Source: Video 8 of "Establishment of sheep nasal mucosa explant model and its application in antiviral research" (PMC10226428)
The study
The authors cut 8 mm discs of nasal mucosa from the inferior nasal concha of healthy 6-month-old lambs, culture them at an air-liquid interface on transwell membranes (37°C, 5% CO2, medium replaced daily), assess the condition of the tissue over time, and use it for work on infection and nasal bacteria.

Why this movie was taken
It appears to belong to the basic description of the cultured explants. At different culture times an explant was folded so that its ciliated surface faced outward, and the folded position was filmed by light microscopy. There is one panel, with no label, fluorescent marker, clock or scale bar. The file has no descriptive caption. The culture time is not stated; other assays used 6 h and 1, 2, 3, 5, 7, 9 and 11 days, so if the videos follow that order the eighth would be day 11, but this is unsure. No infection or bacterial treatment is indicated. Frame interval and scale are not given.

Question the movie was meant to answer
Is there ciliary movement along the folded edge of the explant at this culture time, and if so, where and how does it look?

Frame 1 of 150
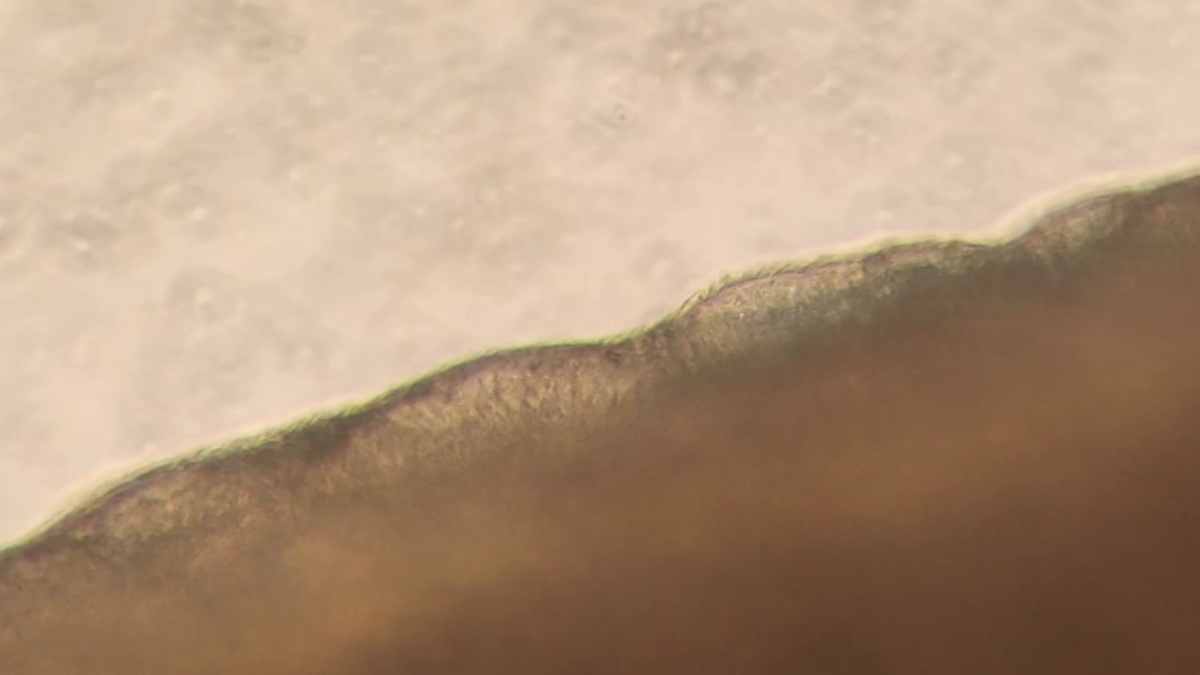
The nasal mucosa lines the lamb's airway with a pseudostratified epithelium in which multiciliated cells stand among mucus-secreting goblet cells, above basal cells that replace them. In airway epithelia generally, each multiciliated cell carries a couple of hundred motile cilia; dynein arms burn ATP to slide the axonemal doublets, and neighbouring cilia beat slightly out of phase, so that waves sweep mucus and trapped particles along. Folding the explant turns this apical surface outward, so the cilia can be seen in profile and tested for beating after a period without blood supply or innervation.

At this moment the epithelium still forms an unbroken cover over the fold, with no bare or sloughing stretch in view. Fine striations run roughly perpendicular to the surface beneath the middle of the edge, as expected of tall, packed columnar cells, while the thick lamina propria below blocks the light. A thin, fuzzy fringe follows much of the outline and looks finely slanted in places, which is probably the ciliary layer, although refraction at the edge brightens this rim and could exaggerate it. The shallow bulges and notches probably reflect buckling of the folded sheet. A single frame cannot show whether the cilia beat; that needs the fringe to change while the cell bodies stay still.

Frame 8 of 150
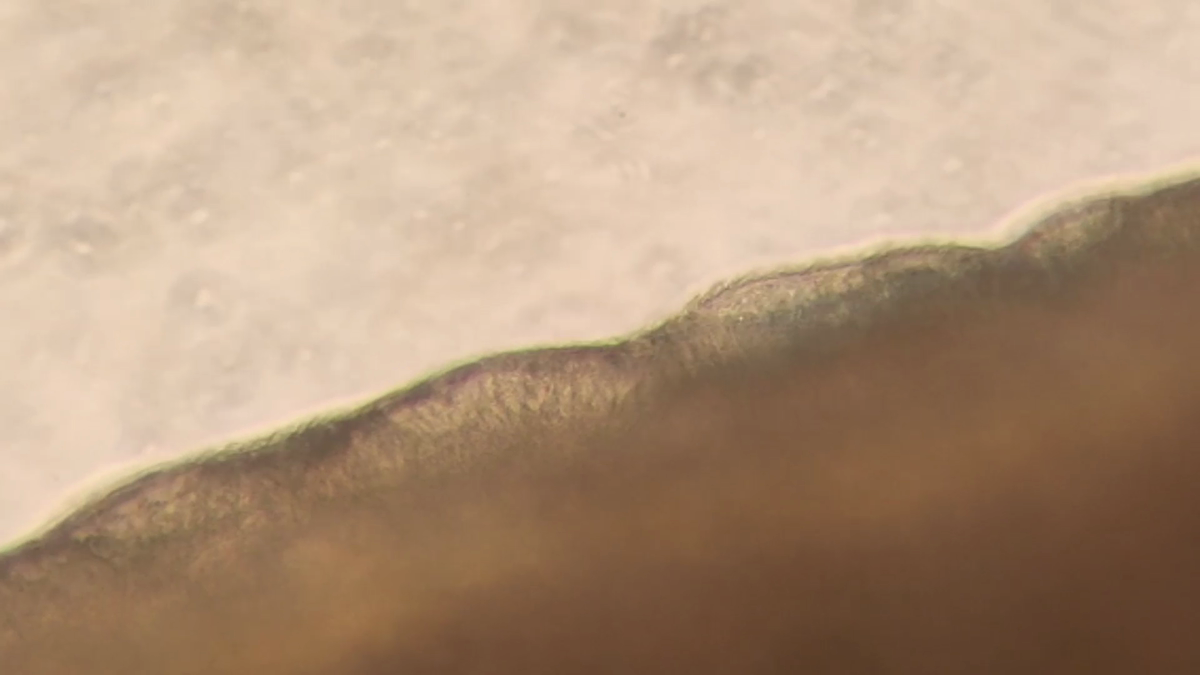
The cilia on this edge are very likely beating, and the fluid beyond them is already moving. Along the sloping stretch beside the middle bulge, the fringe rearranges from one frame to the next: its fine slanted streaks are distinct, blur into a smoother band, then reappear in a different pattern. The near shoulder of the second bulge, past the notch, flickers in the same way, while the columnar striations beneath keep their texture. Such a change, confined to the apical rim, is what dynein-driven bending of the axonemes would produce, and it would mean that these cells still make ATP. The slight shift of the whole edge would move cell bodies and fringe together.

Well beyond the middle crest, a faint paired clump steps steadily toward the higher end of the edge, while the blurred specks around it stay put and are probably stuck to the dish. Flow driven by cilia would do this, though one particle could also ride a current left from handling. No wave can be followed along the surface. In lamb trachea, cilia beat about 13 times a second [PMC7966670], which would leave very few ordinary video frames per stroke.

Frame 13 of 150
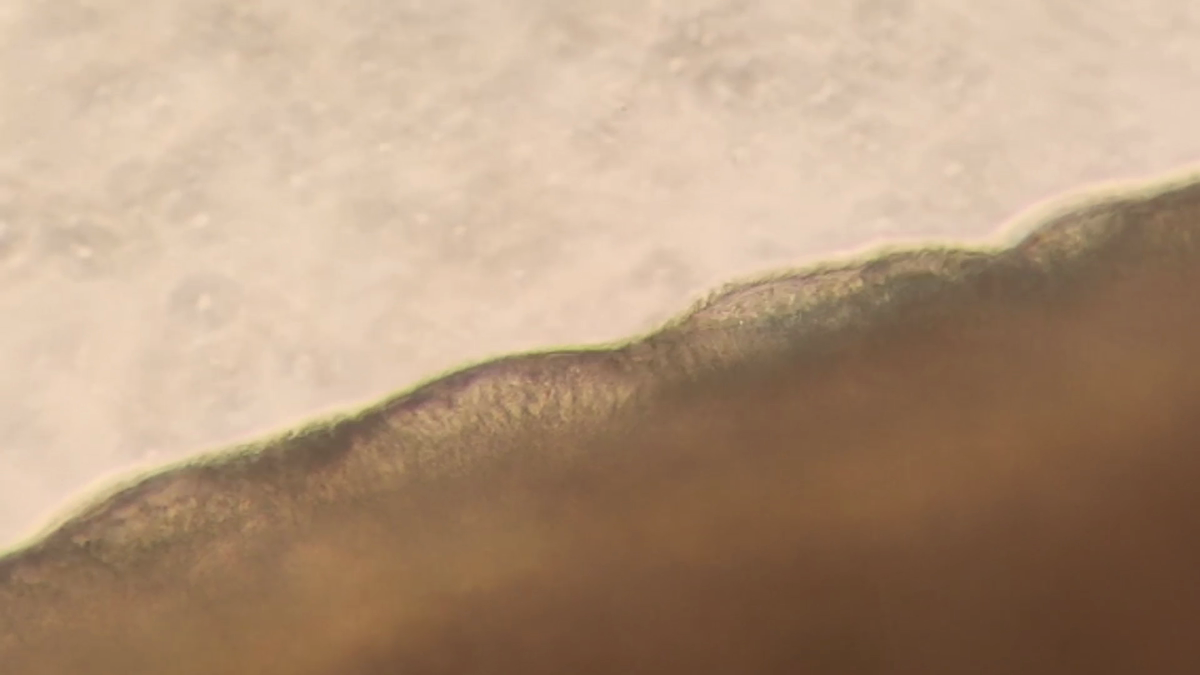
The multiciliated cells go on showing fast apical activity, and two new specks now share the clump's course. On the sloping stretch, the fringe alternates between a fairly even band and a lumpier outline with separate slanted tufts, changing from one frame to the next while the cell bodies beneath keep their texture. On the shoulder of the second bulge, slanted streaks stand out briefly and then merge into a lower fringe. Cilia bending through their strokes is the likeliest cause, although compression may add some flicker.

Off the low end of the edge, one speck close to the epithelium and another somewhat farther out both travel up along it toward the higher end. Both move about a fifth faster than the paired clump, which lies farther from the cells. Faster transport near the surface is what a ciliary pump would give, but the tracks are short and the depths unknown.

The activity looks patchy. The crest of the middle bulge and the lowest part of the edge keep a smoother rim, which could mean fewer or quieter cilia, a mucus coat, or simply cilia out of focus. No travelling wave is visible.

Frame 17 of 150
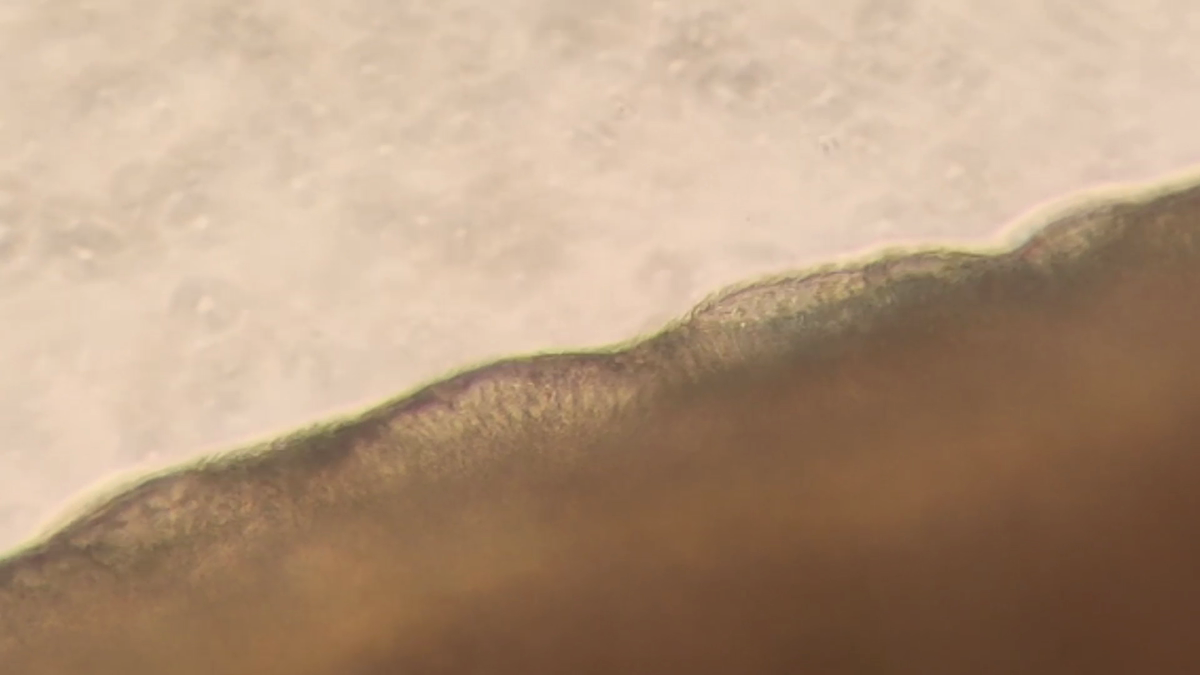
The cilia continue to move, and the fluid above them keeps flowing toward the higher end of the edge. The paired clump, now beyond the second bulge, comes into sharper focus and advances by a similar step each frame, roughly along the surface. Closer to the cells, one of the two specks seen earlier keeps climbing along the lower slope, parallel to the epithelium, with slightly longer steps than the clump. The out-of-focus specks around them stay put. Directed drift at two distances is what bulk flow driven by coordinated effective strokes would produce; convection or a current left from handling would have to be strong right beside the tissue to do the same.

At the surface, the sloping stretch keeps reorganizing: slanted tufts stand out, merge into a smoother band, then reappear sharply in a slightly different place. The tufts lean toward the same end as the particles travel, but still no wave can be followed from cell to cell. The smoother rim at the lowest part of the edge remains comparatively quiet, so the activity still looks patchy.

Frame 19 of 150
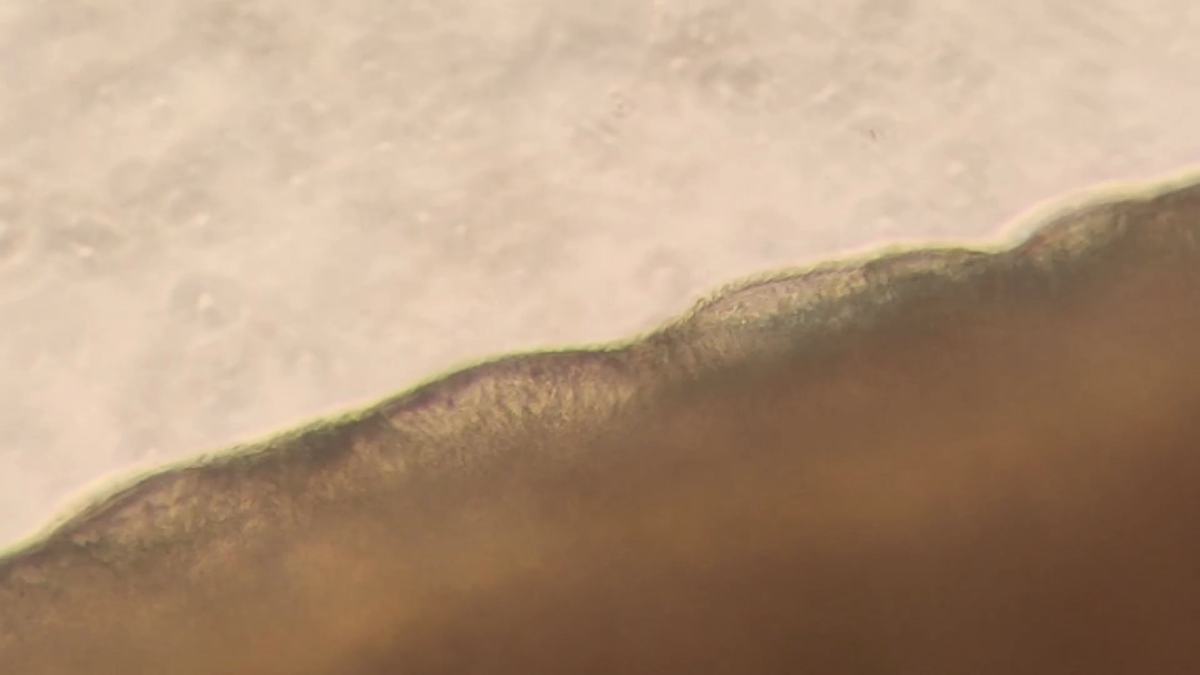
The cilia keep beating over these two steps, and the fluid above them keeps flowing. The free clump outside the second bulge continues toward the higher end of the edge, covering nearly the same distance in each step, while its blurred neighbours stay put. It also changes from a paired to a slimmer, tilted outline, as a small clump would if it tumbled while being carried. Off the lower slope, much closer to the epithelium, the small speck takes two steps in the same direction at about the same pace. Such an even, shared pace fits passive transport better than Brownian jitter or independent swimming. A current from handling is still possible.

On the lower slope, slanted tufts soften and then sharpen in a changed arrangement. The near shoulder of the second bulge also regains a raised, hairy fringe after a smoother moment. Both changes fit cilia moving through different stroke phases, so more than one patch probably remains powered. Sampling is too coarse to tell whether the patches beat in step.

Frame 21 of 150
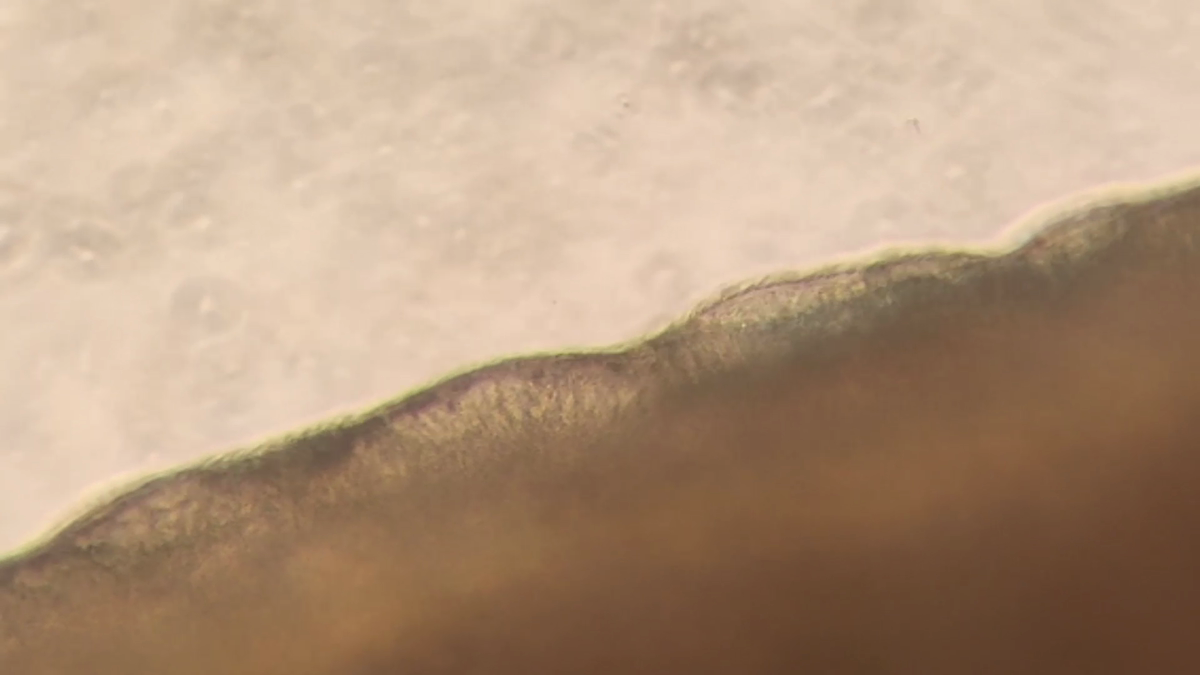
The multiciliated cells remain active, and the two patches keep changing without any obvious match between them. On the lower slope, a fairly even fringe resolves into distinct slanted tufts that sharpen further along the band. On the near shoulder of the second bulge, the raised, hairy fringe settles lower, and short slanted streaks now lie along its crest. The cell bodies beneath hold their texture, so axonemal bending remains the best explanation. At this sampling, the mismatch cannot be read as a real phase difference.

The free clump moves on toward the higher end of the edge at the same pace and again changes outline, now to a small V. Two small specks travel the same way nearer the cells: the one followed from the lower slope reaches the flank of the middle bulge, and another comes into focus above its crest, just short of the notch. The speck on the flank now takes slightly longer steps than the clump. Several particles in one stream fit steady flow, probably driven by cilia. The lowest part of the edge stays smooth.

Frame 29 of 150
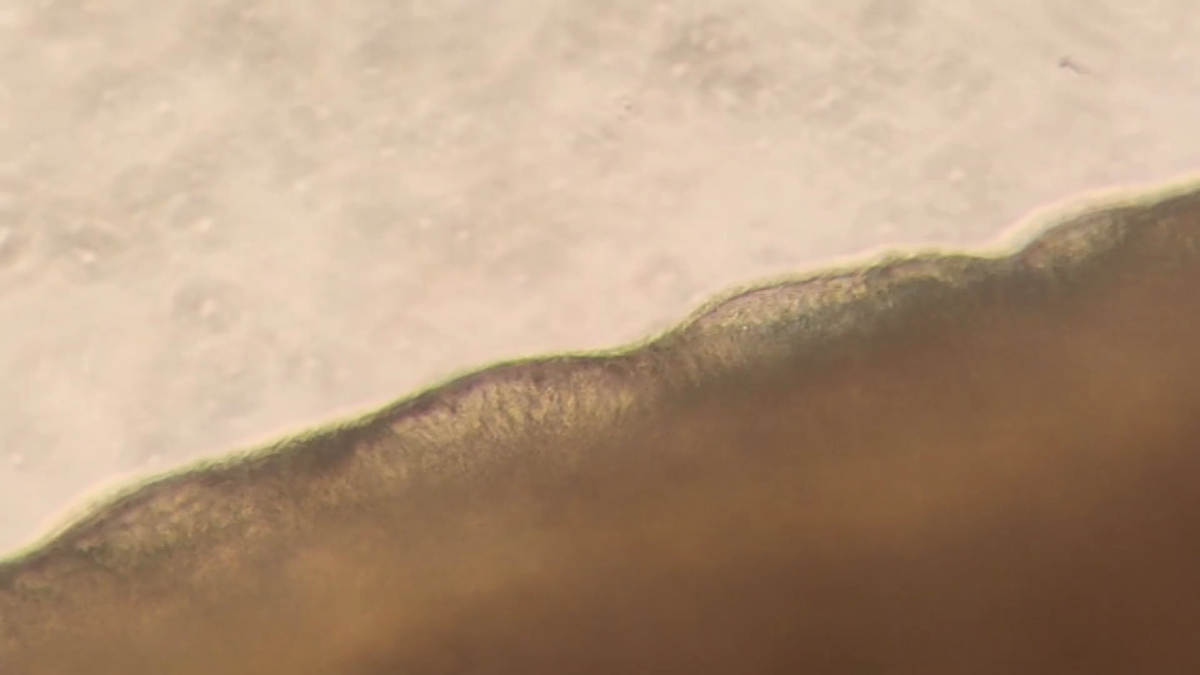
Particles close to the epithelium now follow the same course as the distant clump, which ties the flow more firmly to the ciliated surface. One speck passes over the end of the middle crest and across the notch toward the second bulge; a second follows from the flank of the middle bulge and crosses above the crest. Both keep roughly parallel to the tissue. The second speck is clearly faster than the clump, although it passes over a rim where no beating can be made out, so neighbouring patches may drive the fluid there.

The free clump travels on toward the higher end of the edge with no pause or reversal, drifting slightly away from the epithelium. It keeps changing outline, from a small V to a longer, ragged shape, as a tumbling piece of mucus or debris might.

On the lower slope, distinct tufts soften, then sharpen again in a different arrangement. The near shoulder of the second bulge loses its slanted streaks and lies smoother, while a small tuft stands up farther along its crest. The columnar striations persist beneath an unbroken epithelium, still supporting ciliary bending; no travelling wave can be traced.

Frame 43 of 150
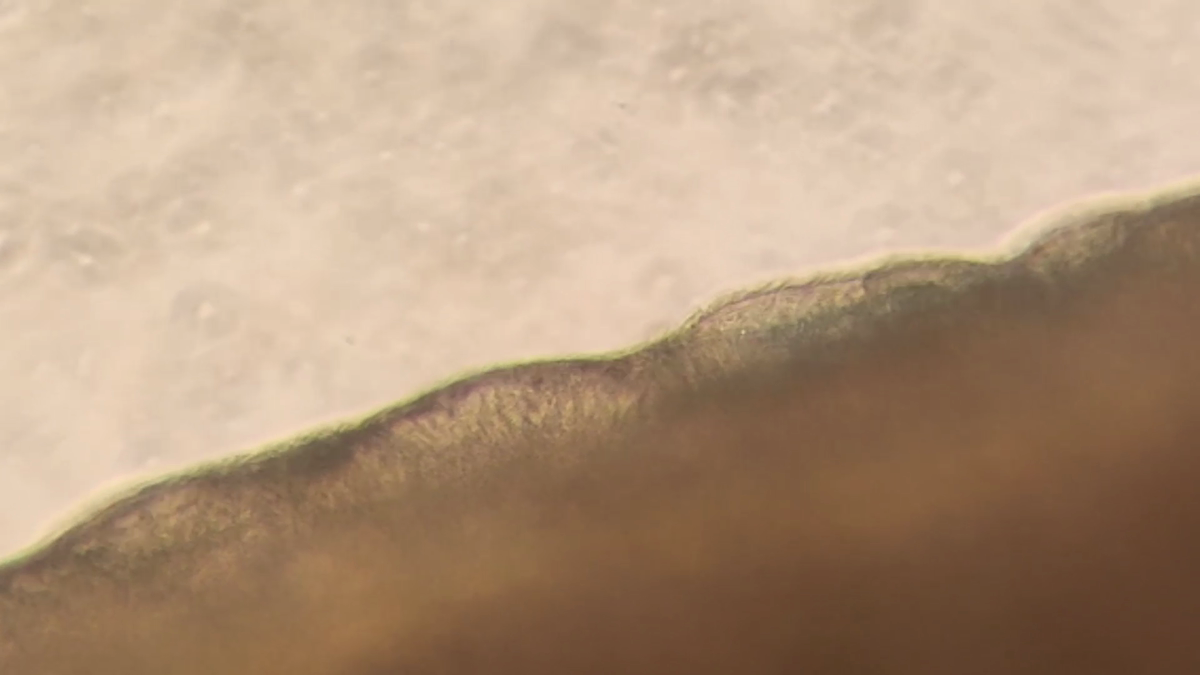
Fluid transport continues: one tracer leaves and others replace it. The tumbling clump keeps heading toward the higher end of the edge, drifting slightly away from the epithelium, and leaves the field early in this interval with no sign of slowing. Meanwhile two small specks, one just behind the other, come in off the low end of the edge and travel up along the lower slope, parallel to the epithelium and much closer to it than the clump was. At least one can be followed almost every frame at a steady pace to a position off the slope of the middle bulge. Particles that come and go on the same heading mark a stream along the ciliated surface, although a residual current could still contribute.

The multiciliated cells remain active. On the near shoulder of the second bulge, the smoother rim gives way to a raised fringe with slanted streaks, while the lower slope keeps alternating between a soft band and separate tufts. These returning patterns, above cell bodies that hold their texture, fit repeated ciliary strokes rather than progressive loss of cilia. The middle crest stays comparatively smooth, so visible activity remains patchy.

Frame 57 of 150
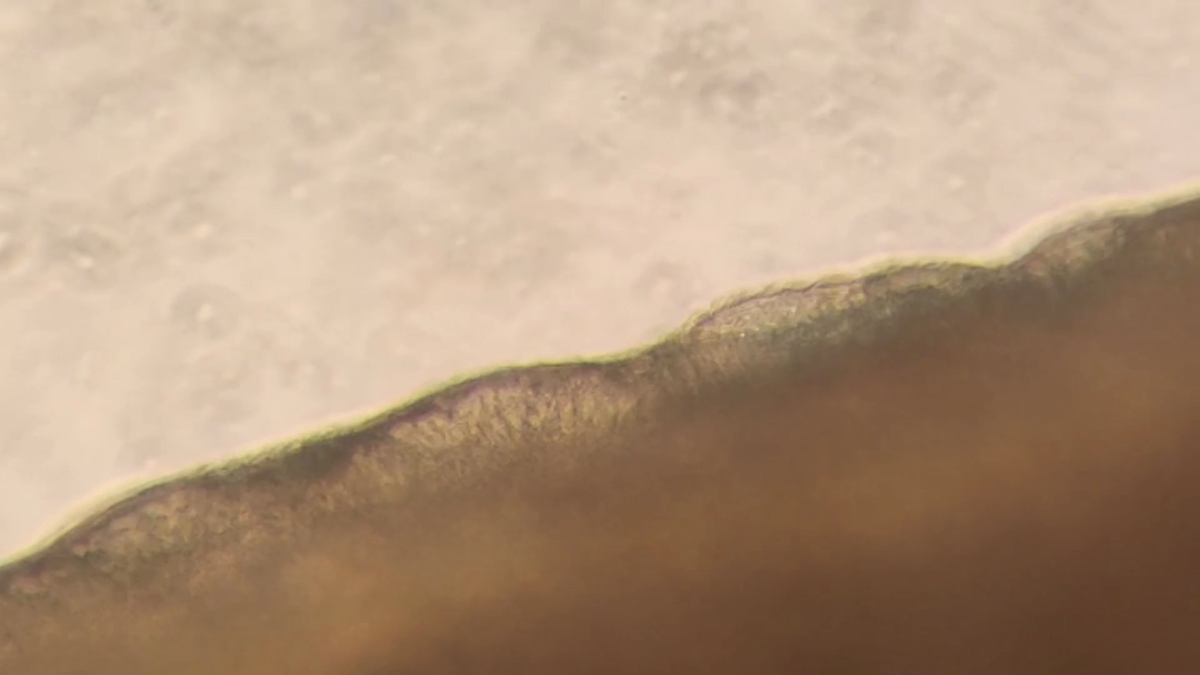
The stream along the epithelium now carries off a cluster of small rounded bodies, probably shed cells or a piece of mucus. Early in the interval the cluster shows up against the last bulge near the higher end of the edge, lifts slightly clear of the surface over the next few frames, spreads a little and leaves the field, at least as fast as any speck so far. Whether the cells there released it, or it was already adrift and came into focus, cannot be told. Moving loose material along the surface is what mucociliary clearance does in the nose.

The speck off the middle bulge crosses above the crest in the same direction and is lost near the notch. Another appears much closer to the cilia tips on the lower slope and takes several similar steps up the middle bulge. Independent swimming is now unlikely for so many particles on one heading.

The lower slope still alternates between a soft band and slanted tufts, and the second bulge keeps a finely streaked fringe over steady cell bodies, consistent with continued beating. The middle crest remains smoother, so flow passing it could be driven by neighbouring patches.

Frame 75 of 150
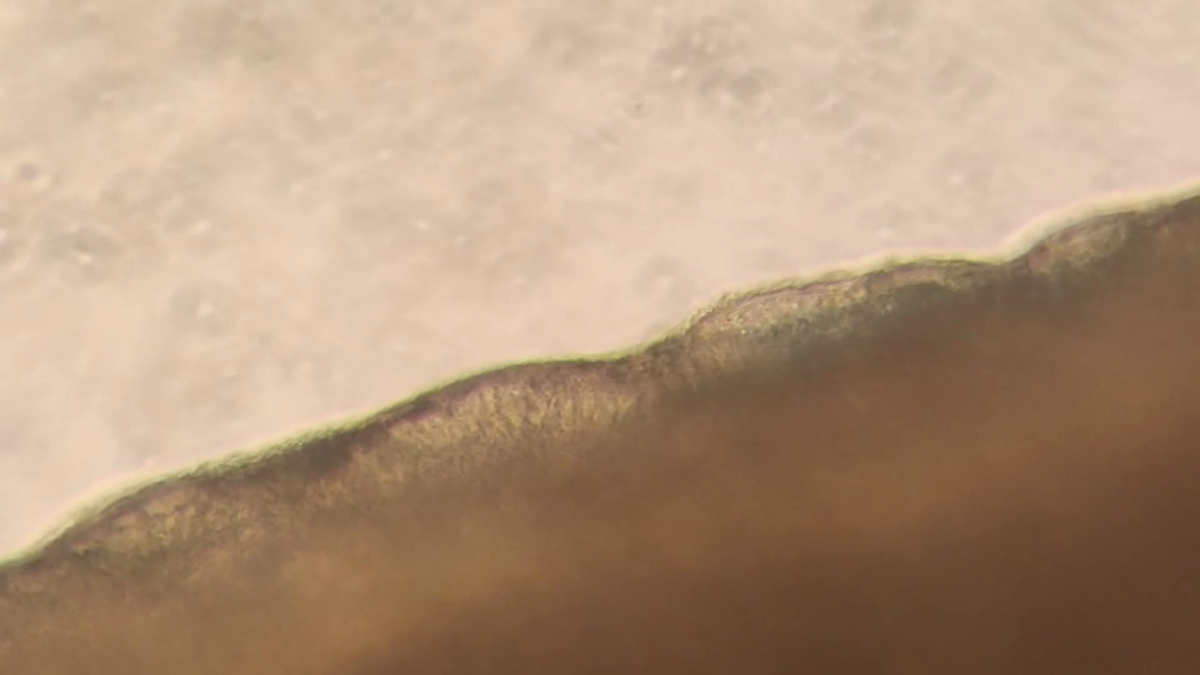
The cilia on both active patches keep beating, with no sign of fading. On the near shoulder of the second bulge, the finely streaked rim repeatedly gives way to a raised, hairy fringe and now ends with tufts standing up at the shoulder and farther along the crest. The lower slope again alternates between a soft band and slanted tufts, over cell bodies that keep their texture.

Fluid far from the epithelium also drifts toward the higher end, but slowly: blurred bodies at the far edge of the field move at only about half the pace of the specks seen earlier beside the slope. A falling speed with distance fits a pump at the cell surface that drags the outer fluid along. Late in the interval, a speck and then a round, rimmed body, possibly a shed cell, come in off the low end of the edge; both already take a few steps on this heading. A dark speck far from the epithelium barely shifts while fluid moves past at greater distances, so it is probably held. The middle crest remains smooth.

